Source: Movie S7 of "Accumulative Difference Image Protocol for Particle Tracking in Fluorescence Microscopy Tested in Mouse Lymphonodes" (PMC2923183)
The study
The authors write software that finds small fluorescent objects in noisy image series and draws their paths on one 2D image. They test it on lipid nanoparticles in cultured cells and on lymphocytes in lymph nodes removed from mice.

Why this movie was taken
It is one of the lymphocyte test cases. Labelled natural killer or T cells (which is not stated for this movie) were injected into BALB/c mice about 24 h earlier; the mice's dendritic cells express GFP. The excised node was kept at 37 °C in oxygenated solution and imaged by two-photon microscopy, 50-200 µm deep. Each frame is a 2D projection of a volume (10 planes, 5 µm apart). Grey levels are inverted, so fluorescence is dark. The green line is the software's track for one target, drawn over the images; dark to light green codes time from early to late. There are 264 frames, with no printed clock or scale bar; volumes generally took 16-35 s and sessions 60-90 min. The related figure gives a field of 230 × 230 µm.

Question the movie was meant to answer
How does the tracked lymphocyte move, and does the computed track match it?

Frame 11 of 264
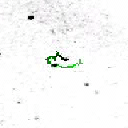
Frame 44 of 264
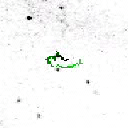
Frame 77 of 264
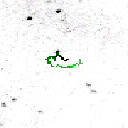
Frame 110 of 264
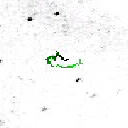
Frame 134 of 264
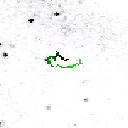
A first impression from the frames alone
Two lymphocytes pause at nearly the same spot about 140 frames apart. Seen: the bright neighbour moves onto the late path by frame 11 and lingers at the bend until about frame 38, then slips outward and fades. The target later stalls at nearly the same place (about 168-180), within roughly one cell diameter by eye. The notes treat the pauses separately. Inference: a fixed feature such as a dendritic cell, stromal junction or tight gap may hold passing cells, so part of the stop-and-go would belong to the tissue rather than the cell. Known: lymphocytes in nodes crawl on stroma and pause on dendritic cells. Two visits could be chance, and slight tissue creep and the overlay limit precision.

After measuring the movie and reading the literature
Shared pause spot vanishes once drift is corrected
Two immune cells seem to pause at the same place in a lymph node some 140 frames apart, but the tissue appears to have slid by most of a cell width in between, so the pauses were probably side by side and no closer than chance would give.

What cannot be tested comes first: there is no stroma channel and no depth, so the proposed cause, a fixed feature that holds passing cells, is out of reach. What can be tested is whether the two cells really slowed at one place in the tissue, and whether that is more than chance. This is one pair of cells in one movie.

The pixels bear out the raw description. The bright neighbour enters the bend by about frame 9, makes a small slow loop until about frame 43, and is lost near frame 52. The tracked lymphocyte slows there over frames 167-190, the longest of its 17 slow episodes. In raw coordinates the sites differ by 0.5-1.35 px, while a cell is roughly 4.4-5.3 px across. The opaque overlay adds about 1 px of uncertainty.

But the tissue was moving. The background slides about 3.5 px down and 2.3 px right by frame 170, and planted shifts were recovered accurately. Five of five other crops drift in the same direction. A band containing the bend's own rows gives 4 px down and 2 px right. One result goes the other way: rows 55-85 gave a weak match with a different direction, and the empty tissue lower down could not be registered.

With the measured drift removed, the slow sites lie 3.8 and 5.4 px apart, about one cell diameter, and 0% rather than 76% of neighbour positions fall within 2 px of the target's path. If local drift were only half as large, the nearer sites would be 1.6 px apart.

Is the closeness special? The target pauses all along its route. Random placement of the neighbour's track nearby gives an equally close pair 11-15% of the time raw and 62-75% registered. So even the raw match is not significant. In 4 of 4 movies with enough tracks, shared pause sites stay within both null ranges, although S8 and S3 lie above the null means and the ranges are wide. Registration lowers the counts, but the along-track null falls too in three of the four, so I do not count this as evidence.

The best explanation is chance proximity of two stop-and-go cells, sharpened into an apparent coincidence by uncorrected drift. A larger feature touching both cells remains possible but unneeded.

The legend already notes a second target lying on the same trajectory early on. Frequently visited hotspots in lymph nodes were shown with many 3D tracks in PMC4798282. Nothing new is left here beyond a practical caution: correct these tracks for drift before comparing positions at different times.

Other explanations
1) A fixed feature (dendritic cell, stromal junction, tight gap) held both cells: about 12%. For: slow episodes 3.8-5.4 px apart (about 7-10 um if 230 um spans 128 px), which a large feature could touch, and much closer if drift at the bend was under half the measured value. Against: rows 45-70 show the full drift, and closeness is within chance even raw (11-15%). No GFP or stroma channel and no depth, so it cannot be tested directly. 
2) The overlay creates the match by pinning measured positions: contributes, not sufficient. Overlay is opaque and both cells give (66.7,53.7) in some frames, but the neighbour at frames 23-30 is largely outside the line and still matched raw. 
3) Same cell or swapped identity: under 5%. Both are visible in frames 1-50. The target is barely seen at frames 58-72, so identity across that gap is inferred. 
4) Different depths: cannot be excluded, as each frame is a projection; it would also count against a shared feature.

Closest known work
PMC4798282 (passages opened), nearest: 20 um cubes of lymph node visited by T cells more often than a null model predicts ('hotspots') in 37 of 41 fields, with different motion there. Same idea, tested with many tracks in 3D; here one pair in projection with no excess over null, so nothing new is left. PMC4865483 (passages opened): review of how stroma and dendritic cells control T cell movement; general mechanism only. PMC10672806 (passages opened): confinement of T cells by tissue; no shared-site test in the passages read. PMC5747518 (not opened; abstract opening): T cells pause even without extrinsic contacts, alongside calcium signals.

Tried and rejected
Registering the lower field: rows below 75 gave correlations of 0.19-0.46 after frame 75 and shifts at the search limit; rows 55-85 gave 0.49-0.61 with a different direction, although a planted shift there was recovered, so that control did not test stability over time. Finding the same cells without overlay in another crop: correlation peaks for the main movie were 16 or less, against 66-102 among the S12, S13 and S3 crops. Repeated frames: none. Automated tracks may be split and each movie has few pairs, so no excess is not proof of absence.

